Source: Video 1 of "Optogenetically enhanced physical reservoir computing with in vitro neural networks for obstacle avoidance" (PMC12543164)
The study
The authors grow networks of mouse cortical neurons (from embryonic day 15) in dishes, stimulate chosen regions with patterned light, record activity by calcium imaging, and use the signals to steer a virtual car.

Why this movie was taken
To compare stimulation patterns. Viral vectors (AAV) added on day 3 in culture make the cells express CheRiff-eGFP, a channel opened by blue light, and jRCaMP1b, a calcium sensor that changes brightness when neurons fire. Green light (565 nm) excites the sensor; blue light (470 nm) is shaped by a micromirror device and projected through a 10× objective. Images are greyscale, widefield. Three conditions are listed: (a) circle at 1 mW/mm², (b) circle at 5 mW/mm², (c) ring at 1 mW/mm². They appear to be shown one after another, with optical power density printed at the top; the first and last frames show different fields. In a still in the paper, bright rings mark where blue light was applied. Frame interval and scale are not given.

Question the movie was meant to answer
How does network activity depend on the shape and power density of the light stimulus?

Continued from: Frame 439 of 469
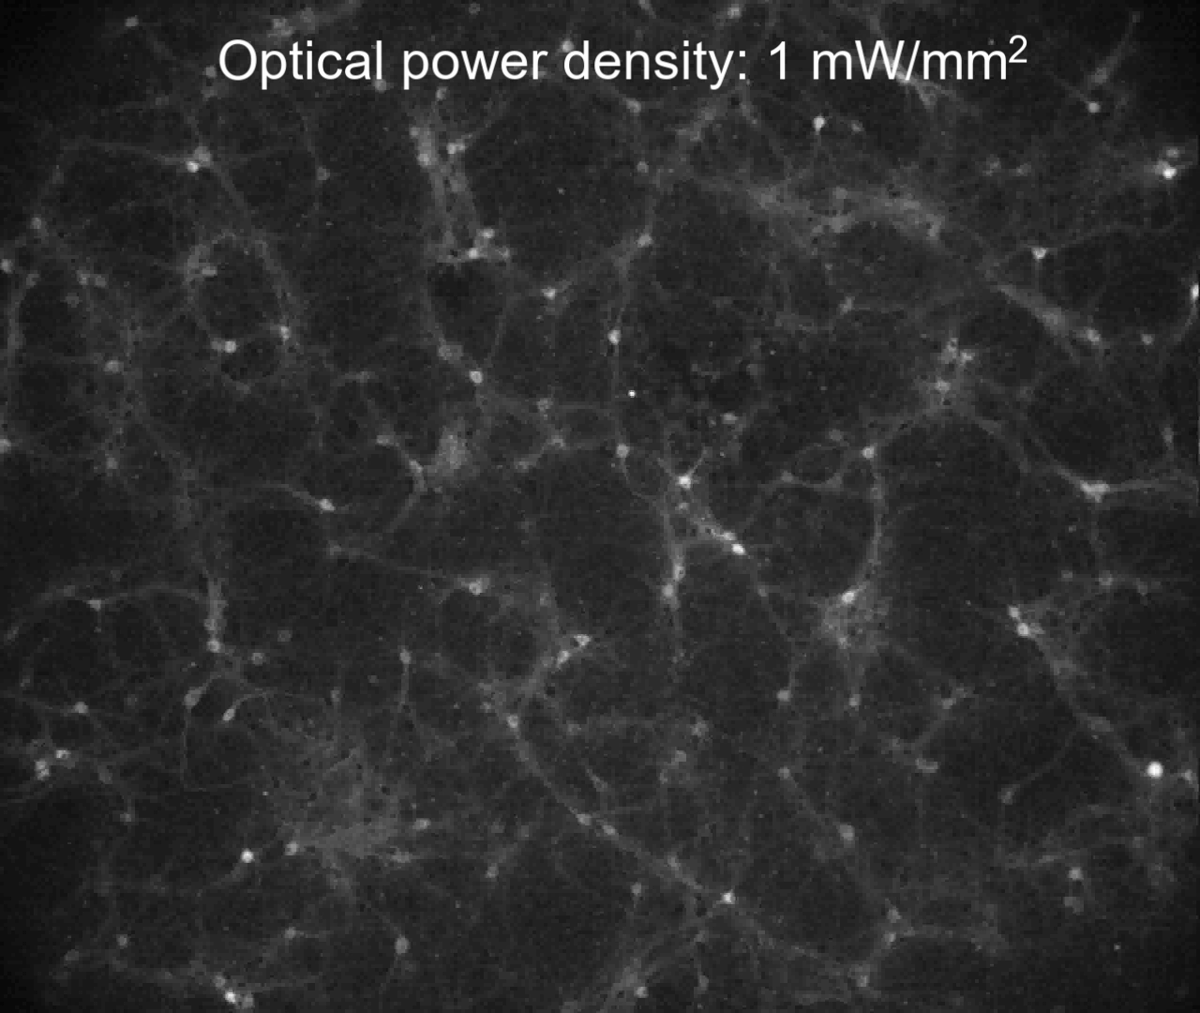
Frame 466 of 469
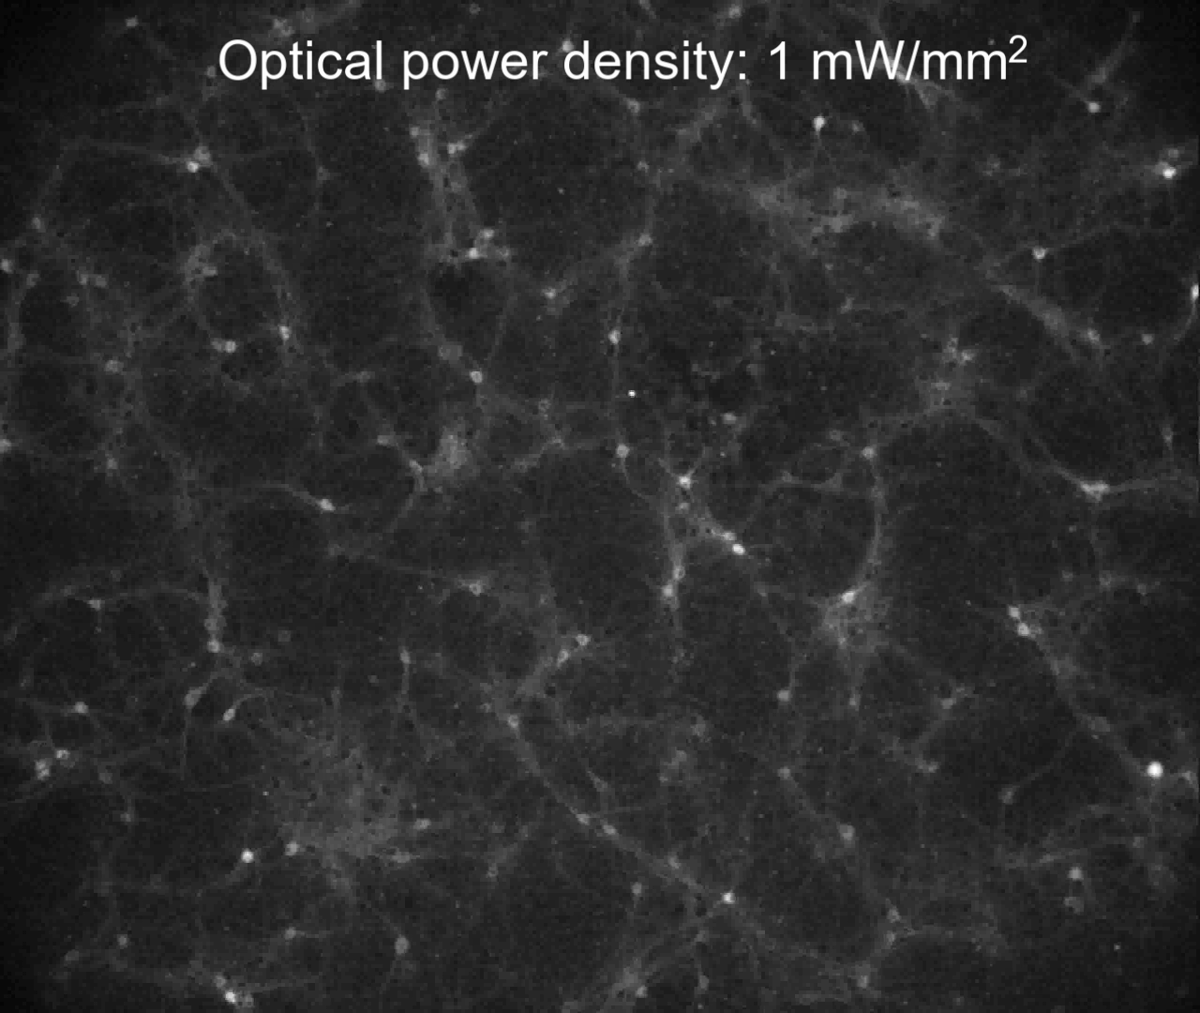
The second network is still recovering, and calcium is now falling in somata as well as neurites. The soma pair on the strand below and left of the fork, the clump up and right of it, and many distant cells dim, while the brightest soma at the fork's far tip holds almost steady. Pumps and exchangers are probably clearing the burst's calcium at different rates, depending on each cell's load and volume. This late somatic decline supports the idea that neurites clear first.

No ring or second burst appears, so the network is not reverberating visibly. Many cells hidden before the pulse remain visible, so recovery is still short of baseline.

Across the series, five 1 mW/mm² disc pulses raised calcium stepwise in a few directly lit cells but ignited nothing outside. Three 5 mW/mm² pulses gave one network response, with further steps in the lit cells, and the ring gave one network response after its only pulse. Power probably matters within the first network, but the ring's advantage is confounded by the change of network and a larger lit area, and lacks repeats.

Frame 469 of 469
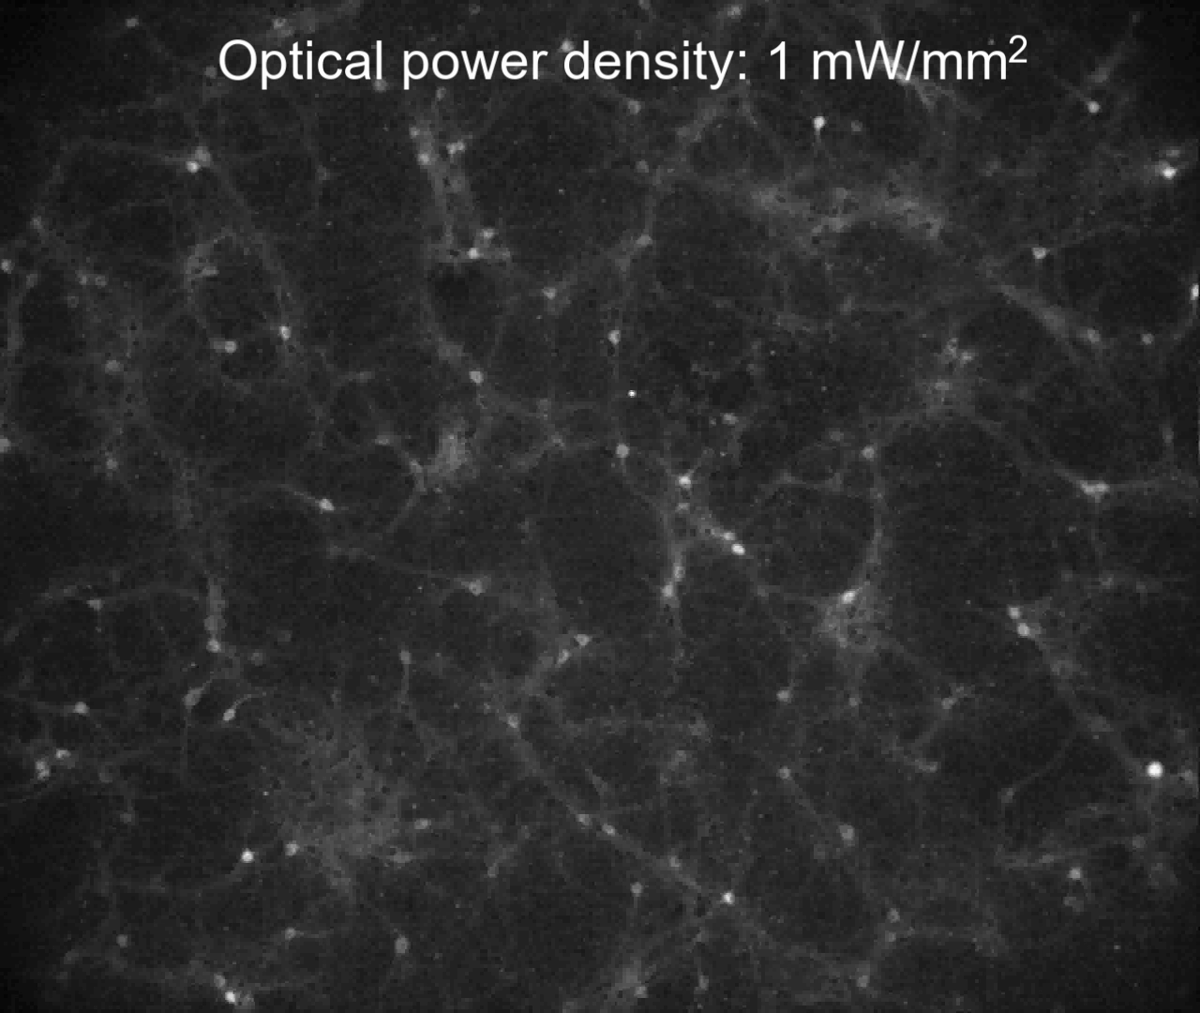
The second network is still clearing calcium when the movie ends, with no new burst and no ring pulse in these last frames. The final frame looks fainter in neurites everywhere and, more modestly, in somata. The change comes as a step, so the video refresh probably exposes a decline that compression had been holding back, and its speed cannot be read. Its size can: neurites have by now lost about two-thirds of the rise the burst gave them, and somata only about a third. At the previous refresh the losses were about a third and very little. This is the clearest evidence that thin processes clear calcium ahead of cell bodies here. The somata on the fork have fallen least, so they may carry the largest load or still be firing. Many cells revealed by the burst remain visible, so full recovery is never shown.

One qualification to my ring reading: spikes started in axons crossing the ring could also travel back to their own somata and along branches, so some distant calcium may need no synapse. The prolonged, culture-wide rise still favours recurrent firing, but blocking glutamate receptors would be needed to separate the two.

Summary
Cultured mouse cortical neurons form a recurrent network in which CheRiff converts blue light into depolarisation and jRCaMP1b reports the calcium that follows spiking. The first network received five 1 mW/mm² disc pulses about 25 frames apart (frames 42–43, 67–71, 92–96, 119–123 and 144–148). A soma pair and a spot on the bundle inside the disc brightened in steps, by roughly 10–20% in all, while cells outside did not respond. At the cut to the 5 mW/mm² recording (frame 173) those cells were back near their starting level. The first 5 mW/mm² pulse (frames 186–190) was followed by a culture-wide rise, clear by frame 208. Two further pulses (frames 211–215 and 238–242) raised the directly lit soma pair again but gave no second network rise. Neurites faded between pulses while somata stayed bright, and later a minority of scattered somata slowly brightened (frames 252–293).

A second network, quiet at frames 319–383, received one ring pulse at 1 mW/mm² (frames 384–385). Calcium rose within a few frames inside and far outside the ring and was high by frame 409. Neurites then fell before somata, and recovery was incomplete at frame 469.

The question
Partly. Within the first network, power density appears to decide whether activity stays local. At 1 mW/mm² five pulses excited a few lit cells without recruiting the network; at 5 mW/mm² one pulse in three was followed by a culture-wide response. A chance burst, direct drive by scattered light and an unknown gap between recordings remain possible explanations for that one response.

The ring was followed by a network-wide rise at 1 mW/mm², suggesting that shape can substitute for power. However, it was tested in a different network, with one pulse, and it lit roughly twice the disc's area if the magnification is the same. More lit axons, a more excitable culture or the ring shape itself could each explain the result, so shape remains unproven.

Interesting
1. Direct excitation and network ignition came apart. Lit cells stepped up with most 1 mW/mm² pulses and with the second and third 5 mW/mm² pulses, yet the network did not follow. Too few driven cells, inhibition, or a refractory state after the first burst could explain this. Fairly sure of the steps, because unlit cells and most other lit structures stayed flat; unsure how many spikes they represent. Vary disc size and pulse interval in the same network while recording spikes.

2. Calcium fell faster in neurites than in somata in both networks. After the ring, neurites had lost about two-thirds of their rise at the end and somata about a third. Thin processes may clear calcium faster, or somata may keep firing. Fairly sure of the order; compression obscures the speed. Test with uncompressed, timed imaging and electrode recordings.

3. The lit ring left no brighter calcium track, and unlit interior cells responded strongly. Spikes started in passing axons probably ignited synaptic recruitment, but antidromic spikes could reach distant somata without synapses. Fairly sure of the pattern, unsure of the route. Blocking glutamate receptors would separate them; tetrodotoxin would test spike dependence.

